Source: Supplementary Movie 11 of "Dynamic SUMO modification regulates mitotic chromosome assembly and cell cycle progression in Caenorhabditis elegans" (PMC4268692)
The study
The authors film the first embryonic cell division of the nematode Caenorhabditis elegans, using RNAi feeding to deplete chosen proteins, and examine the small protein modifier SUMO (SMO-1 in worms) and the enzymes that attach or remove it during mitosis.

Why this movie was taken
It is one of three RNAi movies (top-2, capg-1, air-2) testing candidate proteins for an influence on SUMO. Here the embryo is depleted of AIR-2, the worm Aurora B kinase. Two greyscale panels show the same field: left mCherry, right GFP; the area below them is black. The printed caption gives mCherry-H2B/GFP-AIR-2, but the main text and the look of the frames point to mCherry-SUMO (left) and GFP-H2B histone, marking chromatin (right); this strain assignment is inferred. Live imaging, one image every 10 s, 51 frames (about 8 min if none were dropped). No clock or scale bar is visible in the frames supplied.

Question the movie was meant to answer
In an embryo depleted of AIR-2, where is the signal in each panel, and how do its distribution and intensity change over time?

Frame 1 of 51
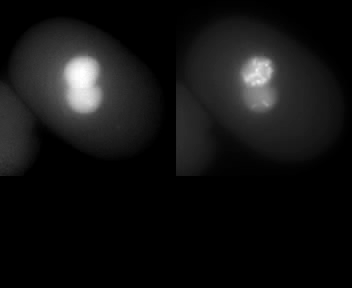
This one-cell *C. elegans* embryo is in late prophase: its two pronuclei have met and press together, but their envelopes have not broken down. Normally, the envelopes then dissolve, the parental chromosomes align on a shared spindle, and anaphase separates them. AIR-2 (Aurora B), working in the chromosomal passenger complex, corrects kinetochore attachments and supports the central spindle and cytokinesis. SUMO, attached by E2 and E3 enzymes and removed by proteases, marks nuclear proteins and, in other work, mitotic chromosomes. The experiment asks whether it still reaches them when AIR-2 is depleted.

Taking the inferred labels, mCherry-SUMO is concentrated in both pronuclei and dim in the cytoplasm, as expected while intact envelopes retain imported SUMO and its conjugates. It fills each pronucleus almost evenly, though near-saturation could hide any chromosomal enrichment. GFP-H2B shows chromatin condensing into threads and clumps in one pronucleus, whereas its partner has a hazy interior and only a few bright pieces at its far edge. That imbalance may reflect focus, but could also mean extra maternal chromosomes, because AIR-2 is needed for meiotic segregation and polar body extrusion. No separate polar body chromatin is visible, which fits but does not prove this; nor can parental origin be read from this frame.

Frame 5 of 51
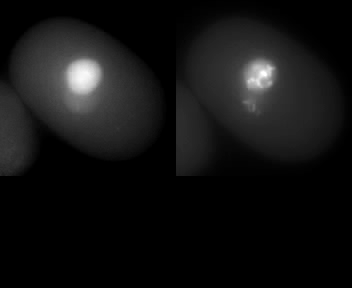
The two pronuclei are entering mitosis out of step: one envelope has become leaky while its neighbour still holds its contents. Over about 40 s, mCherry-SUMO drains from the pronucleus with sparse chromatin until only a faint ghost remains, and its hazy GFP-H2B, probably unincorporated histone, goes too. Its chromosomes stay behind as a few short rods in sharper view, so loss of focus is an unlikely cause; permeabilization, with soluble protein diffusing into the cytoplasm, fits better. A faint SUMO streak there may lie on these chromosomes but is barely above background.

The other pronucleus keeps bright, nearly uniform SUMO, so its barrier still works, while its chromatin gathers into coarser clumps. In normal embryos the two usually break down close together. The delay could come from excess chromatin after failed meiosis, or from AIR-2 loss affecting the envelope or condensation; this movie cannot separate these. The persisting chromatin imbalance makes focus alone a weaker explanation for the earlier difference.

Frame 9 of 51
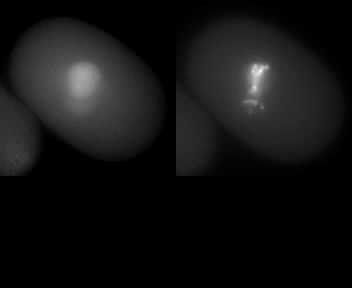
The second pronucleus now becomes permeable and its chromosomes are drawn into a bar. Its mCherry-SUMO barely changes for the first 10 s, then falls steadily over the next 30 s. The cytoplasm brightens meanwhile, so leakage into it explains the loss better than bleaching. This pronucleus therefore opened late rather than staying sealed, roughly 50 s behind its neighbour when their half-emptied points are compared; in the wild-type film of the same study the lag is about 10 s. The remaining SUMO still fills a rounded area, probably because the envelope is leaky but not dismantled; in normal *C. elegans* embryos, remnants of pores and lamina persist around the spindle until anaphase onset (PMC10355831).

As SUMO begins to fall, GFP-H2B clumps gather into a compact bar, probably because spindle microtubules have reached the chromosomes. AIR-2 depletion has not blocked this gathering, though attachment quality is not visible. The sparse set remains as loose curved pieces at the bar's end, so the two parental sets have not merged into one plate.

SUMO shows no matching bar, and the earlier faint streak does not become a clear chromosomal signal. Residual soluble SUMO could still mask weak enrichment.

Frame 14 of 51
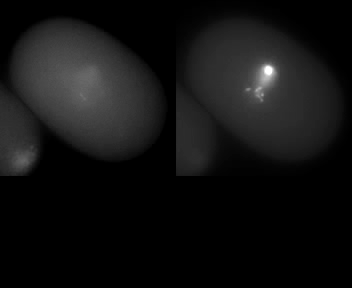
The two chromosome sets share one cytoplasm but do not close the distance between them. Over 50 s the larger set's GFP-H2B contracts from the bar into a dense, saturated ball at the end away from the smaller set. Microtubules may be bunching poorly attached chromosomes, as expected without AIR-2 error correction, but the spindle is unlabelled. The smaller set stays as separate rods that keep reorienting and shift toward the larger set, with one rod left apart, suggesting unstable or uneven attachments. Because the ball forms at the bar's far end, the two centres end about as far apart as they began. The haze between the sets is probably out-of-focus chromatin, so part of the larger set may still extend in depth.

mCherry-SUMO drains almost to cytoplasmic level by the end, leaving a faint cloud around the larger set. As it clears, tiny SUMO specks emerge on some of the rods over the last 10–20 s, so some SUMO probably does reach these chromosomes despite AIR-2 depletion; leftover soluble protein may have masked it before. The ball shows no comparable bright SUMO focus, though it may lie out of focus.

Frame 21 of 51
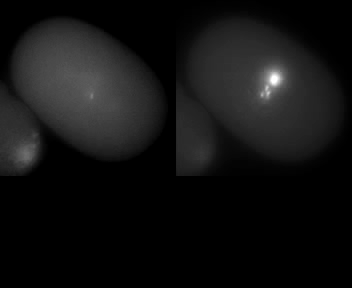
The embryo is still gathering its chromosomes, with no anaphase separation yet. The stray rod rejoins the smaller set within about 10 s, and over the next minute the rods narrow into a tight, still-shifting cluster beside the larger mass. Both sets also move inward toward the embryo's long axis and the gap between them shrinks by about a third, so a shared spindle is probably pulling them together, but they remain side by side rather than interleaved in one plate. That fits capture by microtubules without reliable AIR-2-dependent correction, although uneven parental chromosome sets could contribute. The large mass's dimming and recovery is probably focus drift, not lost chromatin.

The last mCherry-SUMO cloud fades, while the specks on the smaller set persist, travel with the rods and end as one compact focus. This focus covers only part of the rod cluster, so SUMO accumulates on or beside some chromosomes, not along all of them; it could reflect incomplete AIR-2 depletion, or an aggregate, since oocytes lacking AIR-2 kinase activity form SUMO accumulations off the chromosomes (PMC8172070). The larger mass lacks a comparable focus even when it comes into sharp focus, so defocus alone does not explain the difference. In the wild-type film of the same study, SUMO instead forms a thin line along the whole plate.

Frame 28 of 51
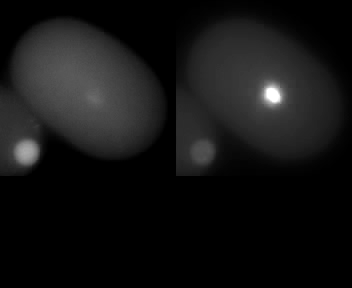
The embryo finally brings its two chromosome sets together, but still does not separate them. Within about 20 s the smaller set's rods are drawn against the larger mass, and over the next 20–30 s they are absorbed into one saturated GFP-H2B mass that rounds up instead of spreading into a plate. A shared spindle is probably pulling them in, so the earlier side-by-side arrangement was a delay in gathering, not permanent separation. AIR-2 loss could leave attachments too poor to align or split this mass, though overlap of the two sets along the viewing axis is possible.

mCherry-SUMO stays compact on the smaller set's side and reaches its strongest at about 240 s, some 60% above its surroundings, then looks bent and blurs into a weak patch over the last 20 s. In the wild-type film of the same study, SUMO on the plate also peaks about 210 s after envelope opening and then falls sharply as anaphase begins, so this may be the same cell-cycle step without separation. Focus clearly contributes, however: the GFP-H2B halo broadens as a neighbouring embryo's nucleus sharpens in both channels. The bulk of the merged mass gains no strong SUMO signal.

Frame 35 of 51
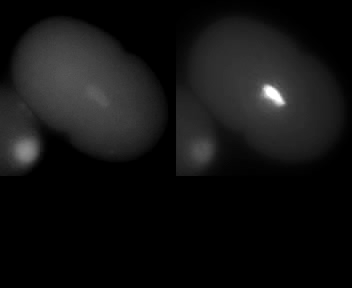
The embryo is now leaving mitosis without separating its chromosomes: the cortex begins to cleave while the chromatin is still one mass. Over about 70 s the GFP-H2B mass changes from a blob to a spindle shape, drawn out along the embryo's long axis and tapering toward the smaller of the two prospective cells, probably the posterior one. Opposing spindle pulls on unresolved or badly attached chromatids would produce this, as expected without AIR-2, though the spindle is unlabelled. About 40–50 s in, a furrow appears, then indents both sides at the level of the chromatin, which spans its path. Furrowing can therefore start despite failed segregation and AIR-2 depletion; whether it completes is still open.

mCherry-SUMO sharpens again within 10 s into a bent line along one edge of the mass, so much of the preceding blur was defocus. It then loses this bright edge and settles as a faint, even streak following the stretched chromatin, about a quarter above the surroundings. There is no bright band between separating sets, unlike the topoisomerase II-depleted embryo of the same study, where strong SUMO marks the midzone. The streak may be weakly chromosomal or on a disordered midzone. The neighbour's nucleus dims in both channels at first and recovers within 30 s, as focus drift would produce.

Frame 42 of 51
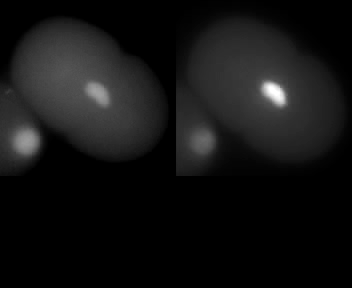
The embryo is probably rebuilding one nucleus around its undivided chromosomes. mCherry-SUMO stays faint for the first 10 s, then climbs steadily over the next minute until it fills nearly the same elongated outline as GFP-H2B. The cytoplasm stays constant and the neighbour's nucleus gains only about a tenth, so focus or exposure is an unlikely cause. Import through a re-forming envelope fits this broad, gradual rise, although SUMO conjugation onto chromatin at mitotic exit could contribute; the envelope is unlabelled. In the wild-type film of the same study SUMO also returns over the chromatin as the furrow forms, but to two separated sets. Reaccumulation therefore does not require chromosome separation and occurs despite AIR-2 depletion.

The chromatin loses its sharp taper, broadens and becomes slightly less intense, as expected if spindle pull relaxes and decondensation begins. No second mass separates, so a single polyploid nucleus is likely.

Cleavage makes no net progress in outline: one indentation deepens a little while the opposite one flattens. Notches stay similarly shallow in the wild-type film, so the outline says little about how far the membrane has ingressed; the undivided chromatin across the cleavage plane is better evidence that division is incomplete. The earlier SUMO streak now looks more like chromatin-associated signal than midzone, since the rise fills that same region.

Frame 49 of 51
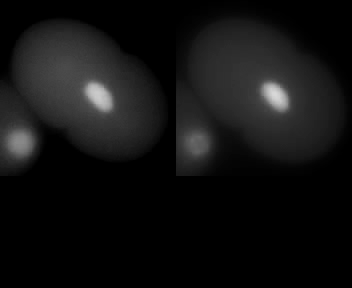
The embryo is probably consolidating a single interphase-like nucleus from its undivided chromosomes. mCherry-SUMO keeps climbing over these 70 s, smoothly filling the nucleus, while the cytoplasm does not brighten, so brighter exposure cannot explain the rise. The cytoplasm instead loses about a tenth of its SUMO signal in one 10 s step, when the GFP background and the neighbouring embryo's cytoplasm dim too. That step is therefore focus or illumination, not SUMO being drawn into the nucleus; only a slow drift of a few percent follows, which import or bleaching could explain.

GFP-H2B loses its saturated core as the chromatin swells from a narrow, irregular mass into a broader, smooth oval, its outline growing by about a third. The dimming step helps remove the saturation, but swelling runs before and after it while total H2B signal after the step hardly changes. Decondensation would spread the same histone through more volume in this way; with SUMO filling nearly the same outline, a sealed, importing envelope is likely. SUMO conjugated to chromatin cannot be distinguished from free nuclear SUMO here.

Cytokinesis shows no sign of completing: both indentations remain shallow, now deeper on the side that had flattened, and the chromatin still lies undivided across the cleavage plane.

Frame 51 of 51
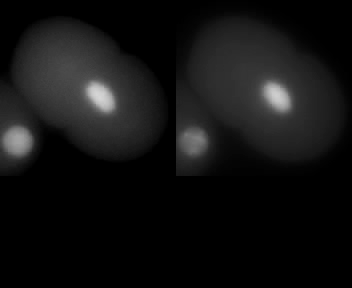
The embryo ends the movie with one undivided, interphase-like nucleus and no sign of completed cytokinesis. Nuclear rebuilding is still under way: over these last 20 s the nucleus enlarges by about a tenth in outline, mCherry-SUMO keeps rising at nearly its earlier pace, and GFP-H2B becomes slightly paler as the chromatin continues to spread. The cytoplasm stays nearly constant, so this is not a change of exposure. Both shallow indentations persist without deepening; the movie stops too early to show whether the furrow would advance or regress.

The neighbour's nucleus brightens and sharpens in both channels within 10–20 s, probably as it moves into focus, so it is a poor brightness reference.

Across the movie, SUMO leaves the pronuclei at envelope permeabilization, appears only as small foci on some chromosomes and a faint streak, and returns to the reformed nucleus. In the wild-type film of the same study SUMO also empties and returns, but in between it builds into a bright line along the whole metaphase plate. AIR-2 depletion therefore did not prevent nuclear reaccumulation. The missing line fits a need for AIR-2, but chromosomes that never align could also fail to show one, so a direct requirement is not established from one embryo.

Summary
In a dividing one-cell embryo, envelope breakdown lets spindle microtubules capture the chromosomes. AIR-2 normally corrects attachments and supports cytokinesis, while SUMO cycles between nucleus, chromosomes and cytoplasm. Here, with AIR-2 depleted, the paired pronuclei start with unequal chromatin and SUMO throughout both (0 s). They become permeable out of step: the sparse one empties by about 40 s, and its partner loses most of its SUMO between about 50 and 110 s, while the cytoplasm brightens. The larger chromosome set gathers into a bar, then a ball, while the smaller set's rods stay beside it, carrying faint SUMO specks from about 110–120 s. The sets join by about 250–270 s without forming a clear plate. SUMO's focus is strongest near 240 s, then fades. Opposing spindle forces probably stretch the mass by 340 s, as a furrow indents the cortex from about 310–320 s, but no separate chromatin masses emerge. From about 350 s SUMO refills the chromatin region, probably by import through a new envelope, and the chromatin swells into one oval nucleus, still growing at 500 s. Segregation has failed, and the undivided nucleus across the cleavage plane shows no sign of completed cytokinesis.

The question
The movie answers the descriptive question clearly, if the inferred labels hold. The left signal's release on permeabilization and the right signal's persistence on chromosomes (frames 1–9) match the study's wild-type mCherry-SUMO/GFP-H2B film. SUMO starts nuclear, drains into the cytoplasm by frame 14, and remains only as a weak focus on part of the smaller chromosome set (frames 14–28), strongest at frame 25. It becomes a faint streak by frame 35, then fills the reformed nucleus (frames 42–51). H2B condenses, saturates the display, stretches and finally dims as the chromatin swells. Nuclear return therefore survives depletion. Mitotic SUMO looks abnormal: the wild-type, top-2 and capg-1 films all show it along the whole metaphase plate, and here no such line forms. That supports an influence of AIR-2, but with one embryo, no aligned plate and unknown residual AIR-2 it does not show a direct one.

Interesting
First, the pronuclei empty about 50 s apart (frames 1–11), against about 10 s in the wild-type film. Excess maternal chromatin could delay one: embryos without AIR-2 activity lack polar bodies and carry extra DNA (PMC8172070), and no polar body is seen here. AIR-2 loss could instead affect envelope breakdown. The asynchrony is clear, its cause uncertain. Filming from meiosis with a lamin marker and parent-specific histone labels, and inactivating AIR-2 only after meiosis, would separate these.

Second, a SUMO focus accompanies the smaller set, but the larger mass lacks one even when in focus (frames 14–28). SUMO may load unequally onto the parental chromosomes, or the focus may be an aggregate, like the off-chromosome SUMO accumulations in oocytes lacking AIR-2 kinase activity (PMC8172070). My confidence is low to moderate. Z-stacks with a kinetochore marker and parent-specific labels, plus SUMO-ligase depletion, would test this.

Third, SUMO's focus fades, a furrow starts and one nucleus re-forms across undivided chromatin (frames 25–51), at roughly the time after envelope opening when wild-type SUMO falls and anaphase begins. Mitotic exit therefore proceeds without segregation. Both notches stay shallow, but wild-type notches are shallow too in this kind of image, so how far the membrane ingresses is unknown. Longer filming with membrane and midzone markers, alongside embryos whose segregation fails with AIR-2 intact, would show whether and why the furrow stalls.

